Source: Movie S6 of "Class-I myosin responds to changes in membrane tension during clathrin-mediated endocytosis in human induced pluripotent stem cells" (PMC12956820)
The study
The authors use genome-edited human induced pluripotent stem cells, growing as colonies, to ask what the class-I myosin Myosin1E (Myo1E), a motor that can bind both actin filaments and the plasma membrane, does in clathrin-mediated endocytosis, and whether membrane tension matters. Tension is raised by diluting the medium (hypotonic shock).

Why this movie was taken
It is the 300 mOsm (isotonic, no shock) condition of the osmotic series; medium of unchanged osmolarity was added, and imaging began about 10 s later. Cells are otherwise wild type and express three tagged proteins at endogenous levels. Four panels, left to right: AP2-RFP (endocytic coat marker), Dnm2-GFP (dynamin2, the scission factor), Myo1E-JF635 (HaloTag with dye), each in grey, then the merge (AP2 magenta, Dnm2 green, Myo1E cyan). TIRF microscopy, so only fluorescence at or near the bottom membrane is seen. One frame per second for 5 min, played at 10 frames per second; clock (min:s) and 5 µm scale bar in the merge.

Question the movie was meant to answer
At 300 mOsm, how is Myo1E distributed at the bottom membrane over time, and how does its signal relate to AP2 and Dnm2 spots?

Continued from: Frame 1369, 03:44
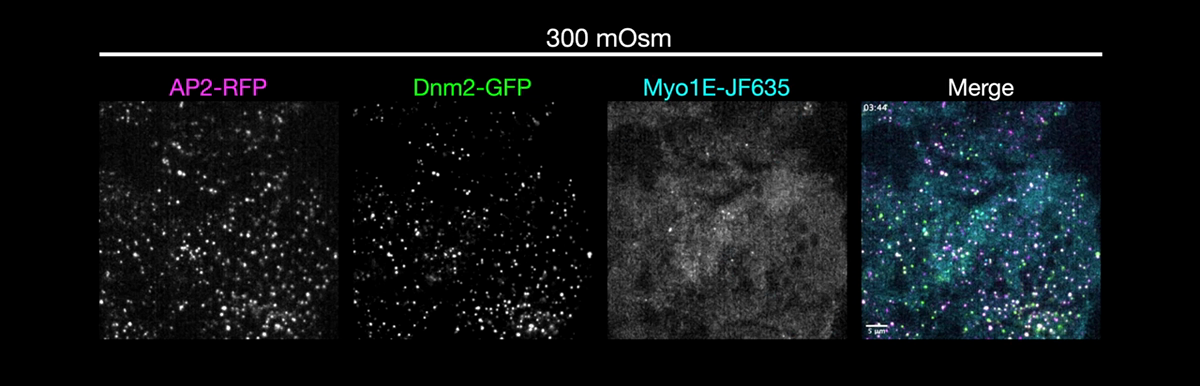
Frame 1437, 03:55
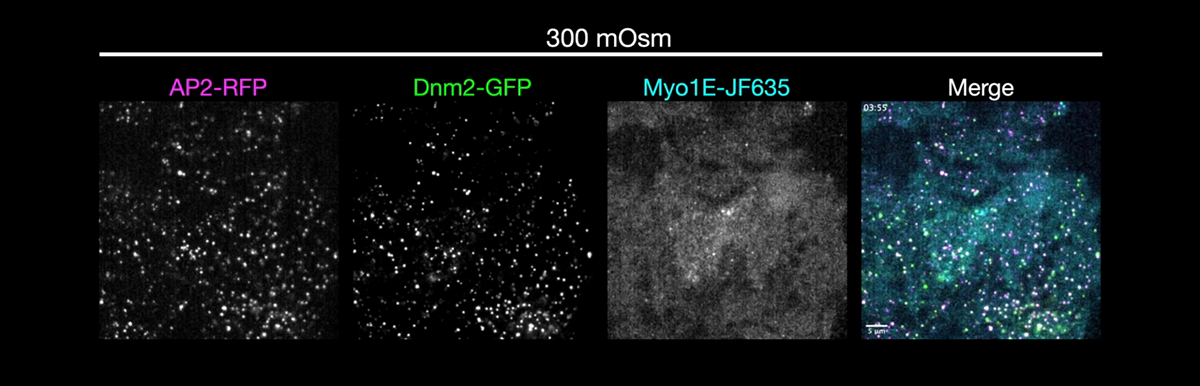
Myo1E flickers briefly at a dynamin site within the cleft while a coated neighbour starts to lose its AP2. The short, elongated Dnm2 spot there is already strong at 03:44 and rises only slightly. Weak Myo1E on it peaks for about one second at 03:51 and then falls back to a fluctuating low level, so this is at most a very brief gain, near the noise. At the adjoining AP2/Dnm2 member, AP2 dims by about a third between 03:44 and 03:55 while Dnm2 climbs, and no clear Myo1E appears. That order would suit a pit nearing scission without visible motor, but uptake is not shown yet.

At the cleft-facing edge, puncta spread into a row by 03:48 to 03:53, on several Dnm2 spots, supporting repeated local assembly or folding at one margin. The especially bright group at 03:55 coincides with a rise in haze of about a quarter over the whole field for one second, so its suddenness, and the apparent recovery of small puncta in the lower area, are mostly imaging.

Most AP2 and Dnm2 spots keep their places without distinct Myo1E, so recruitment remains exceptional at isotonic tension.

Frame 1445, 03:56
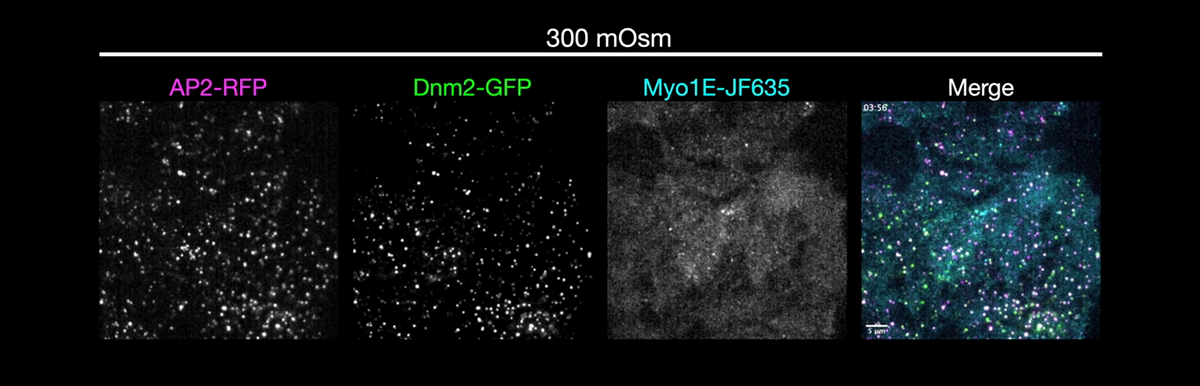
Endocytosis does not measurably advance over this one second. About 95% of AP2 and Dnm2 spots keep their places, and most still carry no Myo1E above the haze. The coated member of the pair in the cleft is still there, its AP2 dimmer than ten seconds earlier, with no clear Myo1E on it.

The compact Myo1E group at the cleft-facing edge holds while the haze dims across the whole field at once. That drop ends a one-second brightening that included the motor-poor gaps, so it is an imaging fluctuation rather than motor leaving the membrane. The group's survival through it supports a real local concentration of Myo1E on the edge's Dnm2-bearing sites, probably with cortical actin or a membrane fold. Several isolated spots farther from the edge hold too.

The small puncta in the lower area become less distinct as the haze falls, so most of their apparent strength at 03:55 was part of the same fluctuation.

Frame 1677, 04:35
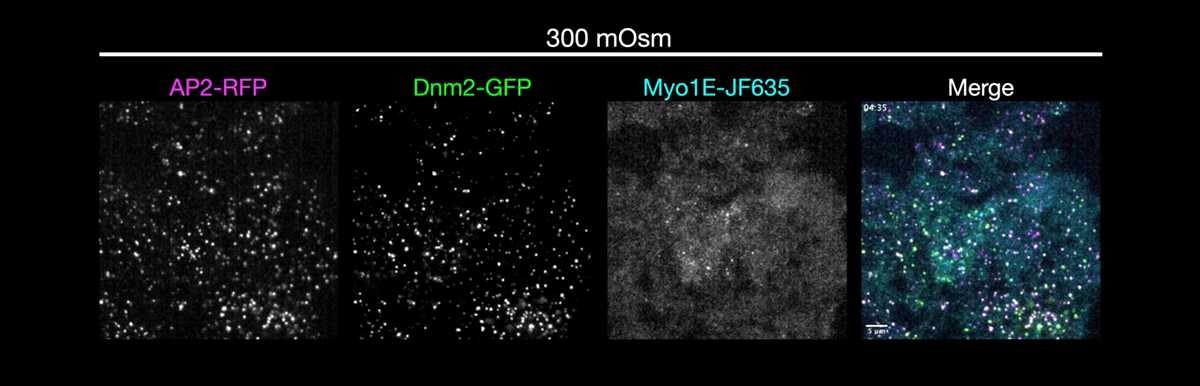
A coated site in the cleft dissolves without visible motor, while Myo1E keeps its hotspot at the cleft-facing edge. AP2 at that site has dimmed steadily and falls to a few tenths of its former level by about 04:05; its Dnm2 drops by about half between 03:56 and 04:02 and further by 04:05, and Myo1E stays near background. This is what completed uptake would look like, although movement out of the TIRF field could do the same.

At the edge the compact group narrows to one dominant punctum by 04:03, shows mainly two by 04:09 to 04:22 and spreads at 04:28. The dominant punctum sits on a Dnm2 spot with almost no AP2, and both stay strong for well over half a minute. A neighbouring punctum, which had AP2 as well, loses Dnm2 and Myo1E together by about 04:05. Motor and dynamin thus share these sites, but their long life with so little coat argues against one ordinary pit each.

At the lower site scattered puncta tighten near 04:09 and disperse again. Left of the band, a Myo1E spot beside Dnm2 dims from about 04:06, looks double by 04:22 and is weak by 04:35.

AP2 and Dnm2 spots partly turn over at similar density, mostly without distinct Myo1E.

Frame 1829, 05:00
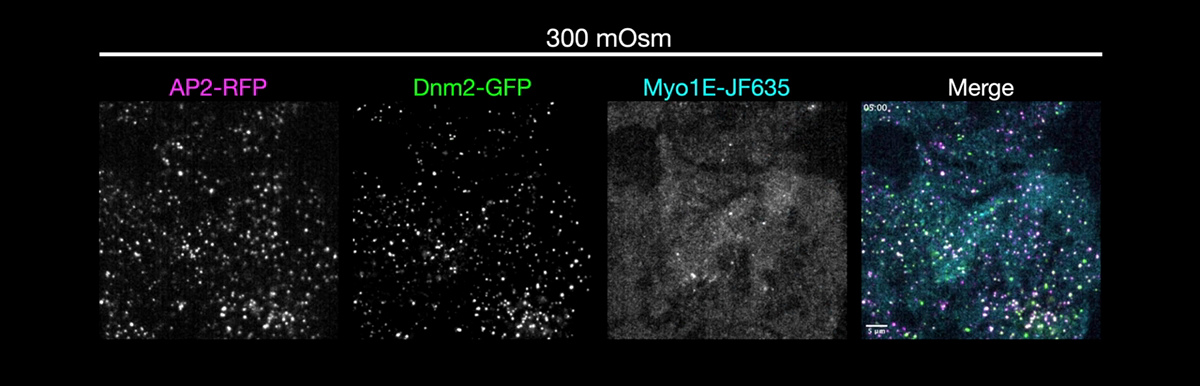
Myo1E ends the movie in a few changing foci on the oblique band, while clathrin-mediated endocytosis runs on largely without visible motor. At the cleft-facing edge a close pair of puncta at 04:39 gives way to one or two weaker ones by 05:00. The punctum that was dominant a minute earlier fades as its Dnm2 declines, whereas another edge site keeps Myo1E while its dynamin is nearly gone, so motor and dynamin are linked at this margin without being locked together.

Below the band, a site that carries strong Dnm2 and some AP2 holds clear Myo1E until about 04:40 and only weak Myo1E from 04:45, with its Dnm2 still present. It is a second coated, dynamin-bearing site that the motor visits without completing uptake. The lower site keeps only small, scattered Myo1E puncta to the end.

AP2 and Dnm2 spots partly turn over at similar density, most without distinct Myo1E. Over five minutes, isotonic cells therefore show no progressive recruitment of the motor to pits, although weak or very brief recruitment could be missed. Whether higher tension changes this needs the hypotonic movies.

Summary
Human stem cells take up bottom membrane through AP2-coated pits, and dynamin2 gathers late to cut the neck. Myo1E could link actin force to that membrane, but at isotonic tension most pits proceed without visible motor. Roughly 375 AP2 and 350 Dnm2 spots are present at any time, and these numbers change by no more than a few percent over five minutes while individual sites turn over.

Myo1E is mainly a diffuse haze, about 1.7 times the field's median along an oblique band beside a dark cleft, probably a cell margin or overlap. Its roughly 30 distinct puncta per frame are of three kinds. Some sit on Dnm2 spots with little AP2, at the cleft-facing edge and the lower end of the band, and last from tens of seconds to minutes. Some are short streaks without Dnm2, as near 00:21 and 01:10. Others are isolated spots without AP2 or Dnm2 that switch off in one step or blink, probably dye on the glass.

Sudden rises in haze last about a second, cover the whole field and come at different times for the different labels, so they are imaging fluctuations. The last Myo1E panel at 05:00 repeats the first one and cannot be used.

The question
Largely answered for this one field. At 300 mOsm, Myo1E stays mostly diffuse and shows no progressive recruitment. Distinct Myo1E lies on about 3% of Dnm2 spots and 2% of AP2 spots, against just over 1% expected by chance. Seen from the motor's side, 36% of its puncta lie on Dnm2 (16% by chance) and 24% on AP2 (17% by chance), so the association is with dynamin more than with coat. On average Myo1E is slightly raised at Dnm2 sites, without a peak as Dnm2 is lost. The clearest visit to a coated site is in mid-band: Myo1E stays about 25 s (01:12 to 01:38) on a spot whose AP2 and Dnm2 do not change. Another coated site loses AP2 and then Dnm2 (03:44 to 04:05) with no clear motor. Weak or one-second recruitment could still be missed. The companion 75 mOsm movie shows about three times as many Myo1E puncta by the same criterion, but it is a single, different field.

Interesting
At several edge and lower-band sites Myo1E and Dnm2 rise or fall together with little AP2 (02:25, 03:10, 03:30, 04:00). The co-variation is fairly secure, the cause is not: dynamin binding by the Myo1E tail, shared cortical actin, stalled late pits or a membrane fold. In spreading cells Myo1E also forms actin-rich puncta unrelated to clathrin (PMC3863413). Image actin, Arp2/3, clathrin and a membrane dye together, and test Myo1E lacking its SH3 domain.

Other Dnm2-rich, AP2-poor patches never gain clear Myo1E (00:00, 03:24 to 03:37), so dynamin alone does not hold the motor. Confidence is moderate. Label clathrin and caveolin.

The motor visits at 01:12 and until 04:40 fall on coated sites that do not resolve. In related stem cells branched actin assembles mainly at stalled pits, and about 30% of events finish without detectable actin (PMC9217951). Whether these are stalled pits is a guess; image Arp2/3 with Myo1E.

At a cell margin beside the Myo1E-poor gap near the field's upper edge, a compact Myo1E cluster with Dnm2 spots persists all movie, brightest until about 01:30 and ring-like at times (02:20). It might be a ruffle or podosome-like structure. Confidence is low. Image actin with dextran uptake and podosome markers.

